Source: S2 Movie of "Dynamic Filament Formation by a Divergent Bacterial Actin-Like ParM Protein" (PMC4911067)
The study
ParM belongs to a plasmid partitioning system, parMRC, with the DNA-binding protein ParR and the centromere-like DNA repeats parC. Purified ParM was already known to polymerise in vitro. The authors put components of the system into a rod-shaped foreign host, E. coli DH5α, using two compatible plasmids, and study ParM by fluorescence time-lapse and photobleaching.

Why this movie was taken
It shows cells with ParM-YFP (plasmid pSK9026, expression unregulated in E. coli) but without ParR and parC, for comparison with cells that have them. Mid-logarithmic cells lie on an agarose pad. Single greyscale panel: the signal is YFP fused to ParM; cell outlines are not shown separately. Widefield fluorescence, 100x oil lens, one image every 10 s for 5 min (31 frames), aligned afterwards to correct x-y drift. No clock, labels or scale bar in the frames shown; scale not stated.

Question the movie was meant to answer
How does the ParM-YFP signal in the cells behave over five minutes when ParR and parC are absent?

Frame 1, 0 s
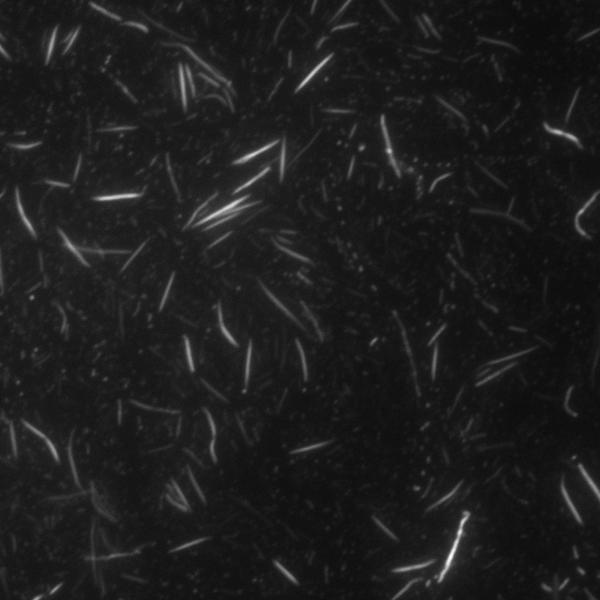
ParM is an actin-like ATPase that polymerises into filaments. In the intact pSK41 system, ParR bound to the parC repeats forms a complex thought to engage filament ends, so that polymer growth can move plasmid copies apart and each daughter cell inherits one. Here E. coli makes ParM-YFP without either partner, so the movie asks what the polymer does alone: grow and collapse, turn over at constant length, move, or sit still. In the related R1 plasmid system, ParM filaments are dynamically unstable unless ParR–parC caps them.

At the start, ParM-YFP has already assembled in many cells, without ParR or parC. The signal is concentrated in slender rods, most straight or gently curved and a few sharply bent, rather than spread through the cytoplasm. Their bright middles and tapering ends suggest bundles with fewer filaments toward the tips, though light microscopy cannot count them. They probably lie along the cells' long axes, but without outlines I can't confirm that, or tell whether neighbouring parallel rods share a cell. Brightness varies widely, probably reflecting uneven ParM-YFP levels and bundle thickness, with focus contributing. The faint specks could be short polymer or debris. One frame cannot show whether these structures are stable or turning over.

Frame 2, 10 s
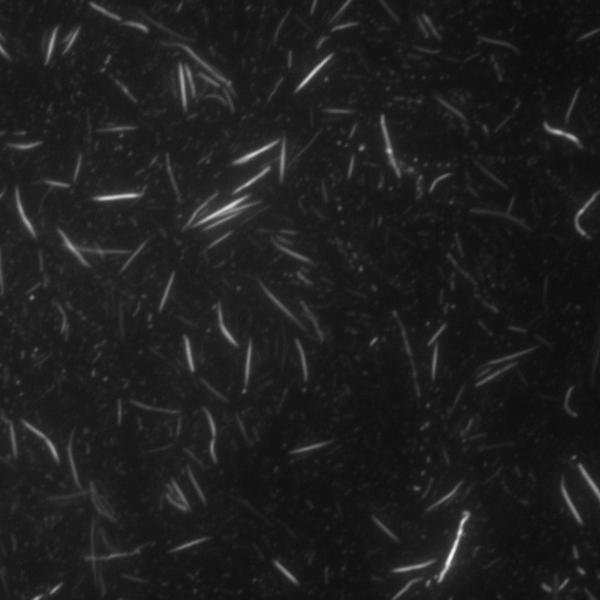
The ParM-YFP bundles hold still over these 10 s: bright and faint rods alike keep their length, bend and position, and none visibly grows, collapses or slides. Even the closely spaced parallel rods keep their spacing. Only some faint specks look different, within the flicker expected between exposures.

This interval is short but not uninformative. Purified R1 ParM filaments, once they turn unstable, shorten by roughly a micrometre or more in 10 s, so whole-bundle collapse at that speed should probably show here, and it does not. Filaments inside a bundle could still be growing and shrinking out of step, or exchanging subunits at constant length, because uniformly labelled polymer would hide both. Lateral bundling may be what steadies these structures without ParR–parC, but that is a guess, and slower change remains possible.

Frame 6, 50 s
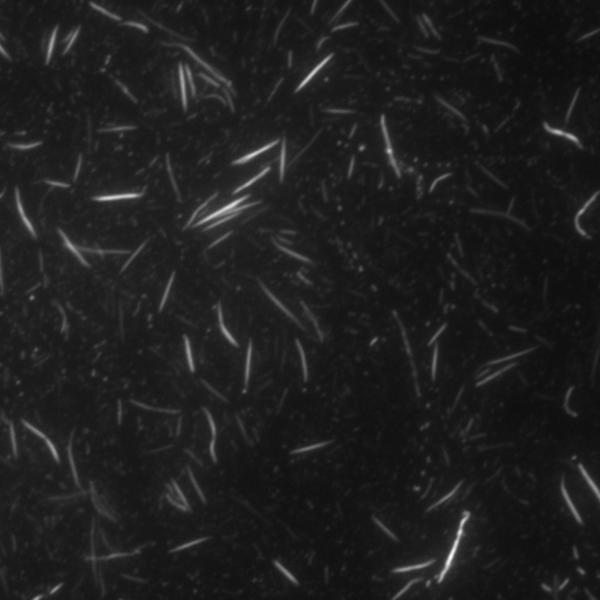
ParM-YFP bundles persist through these 40 s without visible remodelling. Bright and faint rods keep their lengths and tips, the tight parallel group keeps its spacing, and bent rods neither straighten nor buckle further. Their brightness also holds, to within about 2%, so neither loss of polymer nor appreciable photobleaching shows.

The number of rods adds weight. Unsynchronised cells should pass through growth and collapse at different times, yet among roughly a hundred distinct rods I see none caught in either. If bundles typically lasted only a minute or so, many should have gone by now, so their lifetimes are probably many minutes. This weakens the idea of slow whole-bundle cycling, but not subunit exchange at constant length, which needs photobleaching to test.

The rods also do not drift or swivel, probably because they are long and stiff relative to the cell and hemmed in by envelope and nucleoid. Attachment to the envelope would look the same.

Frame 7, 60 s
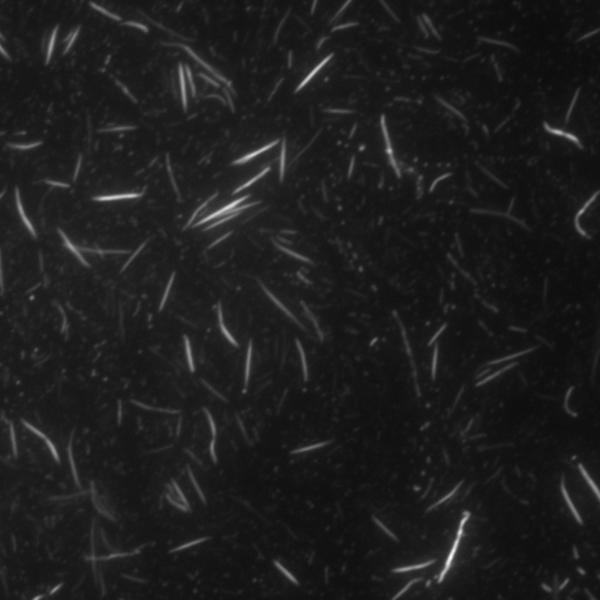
ParM-YFP stays as it was over these 10 s: each bundle I can follow keeps its tips and curvature, including the faint, thin ones where loss of a few filaments should show most easily. No new rod appears in the dark spaces either, so one minute in, there is no visible nucleation to balance any hidden loss.

A probable reading is that assembly has reached a steady state, with free ParM near the concentration at which bundle ends neither gain nor lose net length. Subunits could still exchange there, or ATP hydrolysis could be slow or uncoupled from disassembly within bundles, perhaps influenced by the YFP tag or unregulated expression. Poorly energised cells would be another explanation. Cell growth can't rule that out yet: even a 30-minute doubling time would lengthen a cell by only about 2% in a minute, too little to see through these rods.

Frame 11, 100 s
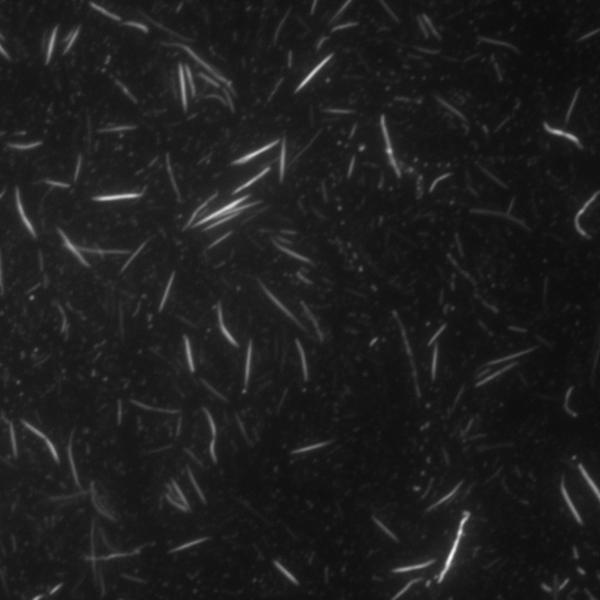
ParM-YFP bundles remain unchanged, and the 10 s steps now exclude one kind of hidden activity: no rod visibly shrinks and regrows between 60 and 100 s, so constant length is not just the net result of brief excursions. Tips hold in every step, for bright straight rods and faint thin ones alike. Any end growth or shortening must be too small to resolve, or too brief to catch at this sampling.

The closely packed rods that converge at one end also keep their angles and gaps, with no zipping together or fraying. If some share a cell, lateral association has probably already settled; if they lie in separate cells, their spacing says nothing about bundling.

Without ParR–parC, then, ParM still assembles but shows no visible remodelling. That fits a stable polymer or balanced subunit exchange, which uniform labelling cannot separate.

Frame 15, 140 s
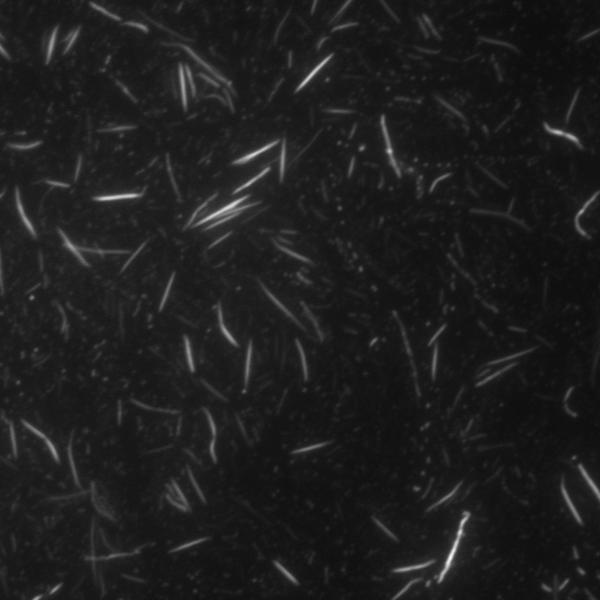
ParM-YFP polymer is still at rest, nearly halfway through the movie: the rods I can follow keep both tips, their bends and their neighbours, with no new rods and no losses. The brightest bundle in the converging group also keeps its brightness to within about 1% through 140 s. Constant length could hide a bundle that thins evenly as filaments leave its sides, but such thinning would dim it, so both its length and its polymer content appear steady.

Nor do the bundles migrate along their own axes. Treadmilling with net growth at one end and loss at the other would carry both tips the same way, and they do not move, so any such flux must be very slow. Exchange in place remains open.

Cell growth is still a weak test: a 30-minute doubling time would by now add only about 5% since the start, near what I could detect here.

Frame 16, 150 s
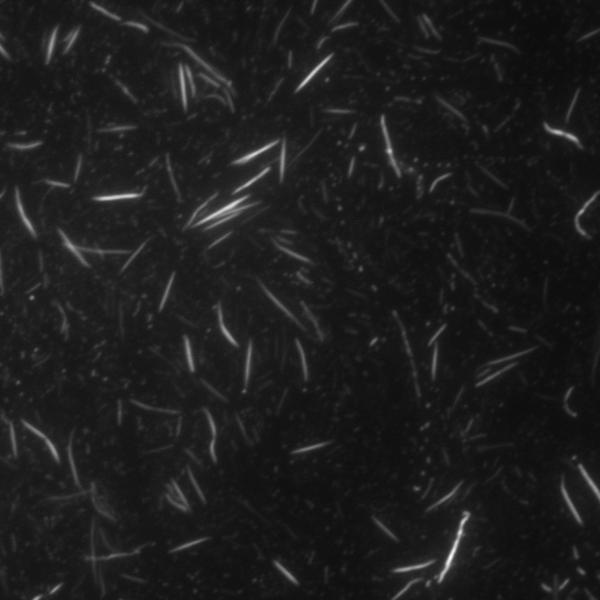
ParM-YFP stays assembled and still at the movie's midpoint: rods across the field, including the converging group, keep both tips, their bends and their spacing, with no detectable loss or new assembly.

The bends add something about mechanics. Sharply hooked and kinked rods are no straighter than before. A free elastic filament bundle would spring back in well under a second, so something must hold these shapes: confinement by the cell envelope, crosslinks between filaments that set the curve, or joints between separate segments. Without outlines I can't choose.

The dark surroundings of the rods matter too. A large unassembled pool should fill each cell with diffuse signal and reveal its shape, yet I see no clear cell bodies. Most ParM-YFP is therefore probably in polymer, although display contrast could hide a modest pool. If a steady state holds, it probably needs little free ParM; subunit exchange remains untested.

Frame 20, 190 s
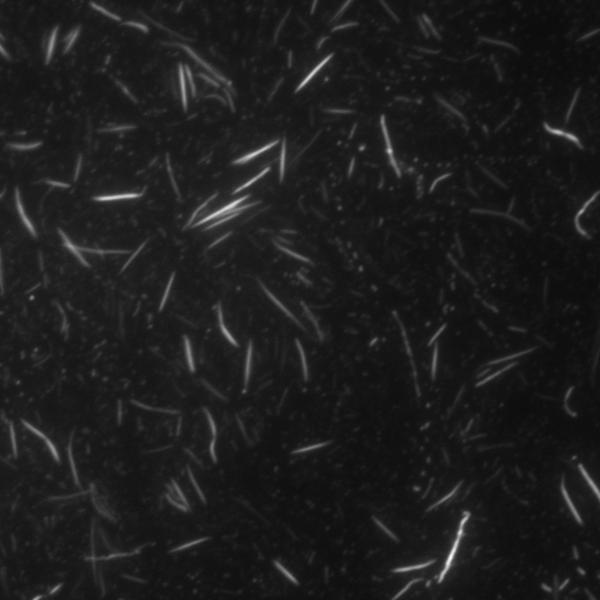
ParM-YFP bundles still neither grow, shorten nor rearrange: bright and faint rods keep their tips and bends through every 10 s step to 190 s, including the crossed pair and the converging group. The field as a whole holds steady too, so stage drift is neither hiding nor imitating movement of bundles along or across their cells.

More than three minutes without net change strengthens the case for long-lived polymer, and it begins to say something about the cells. Doubling every 30 minutes would have lengthened them by 7–8%, yet the median rod length has changed by less than 1% and tightly grouped neighbours have not spread apart. Probably the cells are growing more slowly on the pad, or growth is passing without ParM following it; without outlines I can't separate these. Low energy supply therefore remains a possible contributor to the stillness, and subunit exchange at constant length is still untested.

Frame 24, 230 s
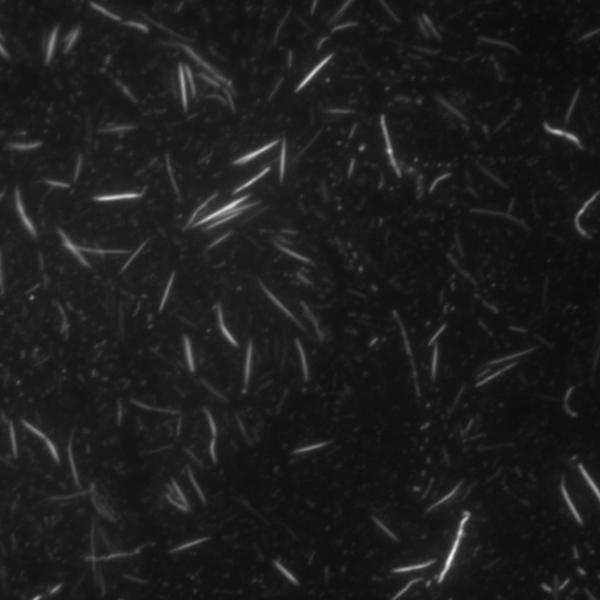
ParM-YFP remains locked in the same arrangement through 230 s: long bundles, short rods and the converging group keep their tips and angles.

The small structures now add something. Many compact foci beside the kinked rod and below the converging group stay in place for the full 40 s. A freely diffusing particle of roughly 100–200 nm in *E. coli* cytoplasm would probably wander visibly in that time. These foci are therefore probably trapped or attached, or are debris outside cells; if they are short ParM polymer, they are neither elongating nor being absorbed into neighbouring bundles.

One focus breaks the pattern. Next to the small curved rod beyond the kinked rod, it was still at 190 s but from 200 s hops back and forth by up to roughly half a micrometre, returning rather than travelling on. It may have come loose from a tether and now jiggle in a confined space; that looks like passive motion, not polymer-driven transport. A few fainter foci also wander slightly.

So small size alone does not make a structure mobile here, and length alone probably doesn't explain the stillness of the rods. Stable packing or low cellular activity remains possible, and exchange within bundles is still hidden.

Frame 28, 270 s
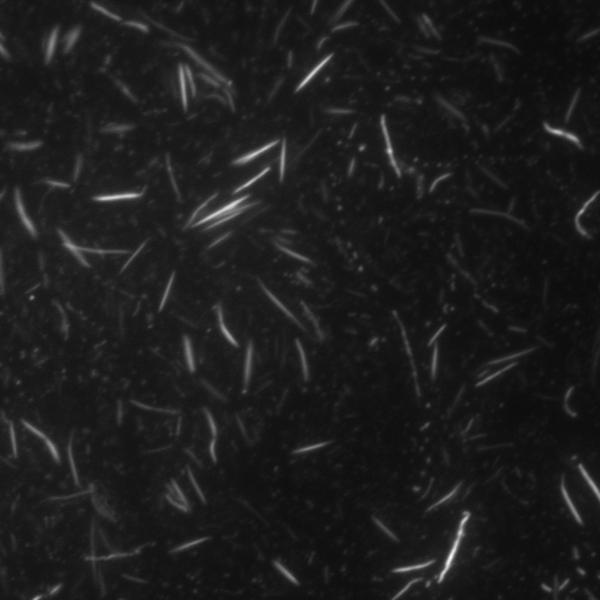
ParM-YFP bundles stay put for these 40 s as well. The converging group, the crossed pair and the sharply hooked rod keep their tips and angles. Several rods look broader and softer, most clearly at 270 s, without shortening, which fits a focus change better than bundles loosening. The loose focus beyond the kinked rod makes one more hop of about half a micrometre at 260 s and stays there, still close to where it began.

Four and a half minutes now allow a rough limit. No scale is given, but if the cells have normal *E. coli* width, a tip displacement of about a quarter of a micrometre should be noticeable, and nearly all tips stay within it. Bundle ends are therefore probably gaining or losing less than about 1 nm per second. With subunits a few nanometres in size, that is under roughly one subunit per second per filament of net change, far slower than the collapse known for unstable R1 ParM. This limits net change at bundle ends only: filaments inside could still exchange subunits in balance, and slow metabolism on the pad remains a possible contributor.

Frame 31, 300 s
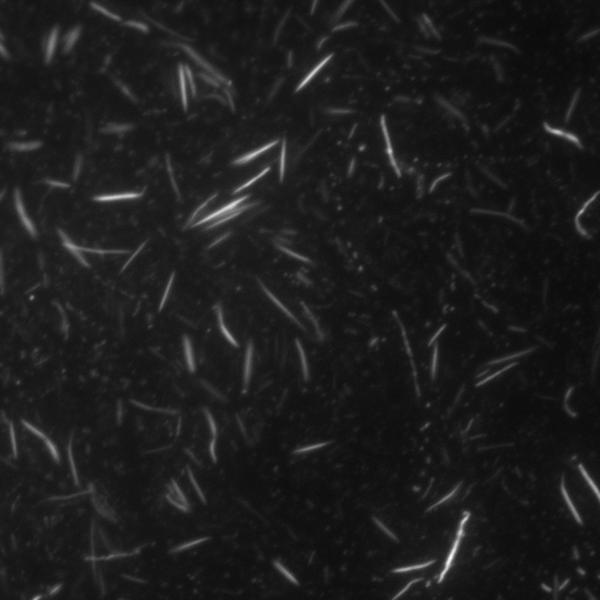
ParM-YFP ends the movie as it began, in long-lived bundles. In the last 30 s, the converging group, the crossed pair and the faint thin rods keep their tips and bends, and no rod appears or is lost. Many rods are now visibly softer, some much more than their neighbours, but their total signal does not fall, so different depths going out of focus explain this better than loss of polymer.

Over five minutes, ParM without ParR–parC assembled but its bundles showed no visible growth, collapse or movement; only a few small foci wandered. So the complex isn't needed for polymer to form or persist here, unlike uncapped R1 ParM, though bundling, the YFP tag, high expression or low metabolism could contribute.

Balanced subunit exchange stays hidden. Bleaching part of a rod would test it: recovery in place means exchange, and a persistent gap means little turnover.

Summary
ParM is an actin-like ATPase whose polymer normally works with ParR bound to parC to move plasmid copies apart. Here *E. coli* makes ParM-YFP without those partners. By 0 s the protein has already assembled into rods, probably filament bundles, and little diffuse signal is visible around them. From 0 to 300 s nearly all rods keep their tips, bends, brightness and neighbours, including the converging group and the sharply hooked rod. No bundle visibly forms, collapses or glides. The field does not drift measurably, and the softening of many rods, slight from about 200 s and marked from 270 s, is probably focus. Most small foci also stay in place; a few wander within a fraction of a micrometre.

Polymerisation therefore does not need ParR–parC, and the bundles outlast the movie. Lateral packing, slow or uncoupled ATP hydrolysis, the YFP tag, high expression or poor cell energy could each contribute to this stability. Tag and energy are weaker as sole causes, because the same ParM-YFP remodels in the study's matching movie with ParR and parC.

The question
Without ParR and parC, ParM-YFP remains in essentially static rod-like bundles for five minutes, with no visible growth–collapse cycles or directed movement. Comparing 0, 60, 140, 230 and 300 s shows this best, and the 10 s steps reveal no transient collapse. At 300 s about 2% of measured tips are displaced by more than roughly a quarter of a micrometre, against about 17% in the matching movie, where structures also appear and vanish. The movie answers clearly at the level of whole bundles. Alone it answers only partly about dynamics, because uniform labelling hides subunit exchange. The companion bleaching movie fills that gap: without ParR–parC, bleached stretches stay dark for over three minutes, so exchange is probably slight. Cell outlines, growth and scale are missing here, so position within cells and metabolic state are unknown.

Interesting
1. One focus beyond the kinked rod is still until 190 s, then hops back and forth by up to about half a micrometre. It could be short polymer or debris that came loose and is now confined. The motion is clear, its cause is not. Faster imaging with a cell-outline marker would show whether it diffuses inside a cell.

2. A row of faint foci beside the kinked rod persists from 0 to 300 s. It could be a segmented ParM bundle, separate short polymers lined up in one cell, or debris. The alignment is fairly clear, its identity is not. Membrane staining with super-resolution or electron microscopy would tell them apart.

3. A few bundles are two to three times longer than most, and others are sharply hooked. Long bundles could lie in elongated cells whose division is disturbed, or be several bundles end to end. Hooks could reflect confinement or joints. The shapes are certain, the causes are guesses. Phase contrast with a division marker would address the first; gently lysing cells and watching whether hooks straighten would address the second.

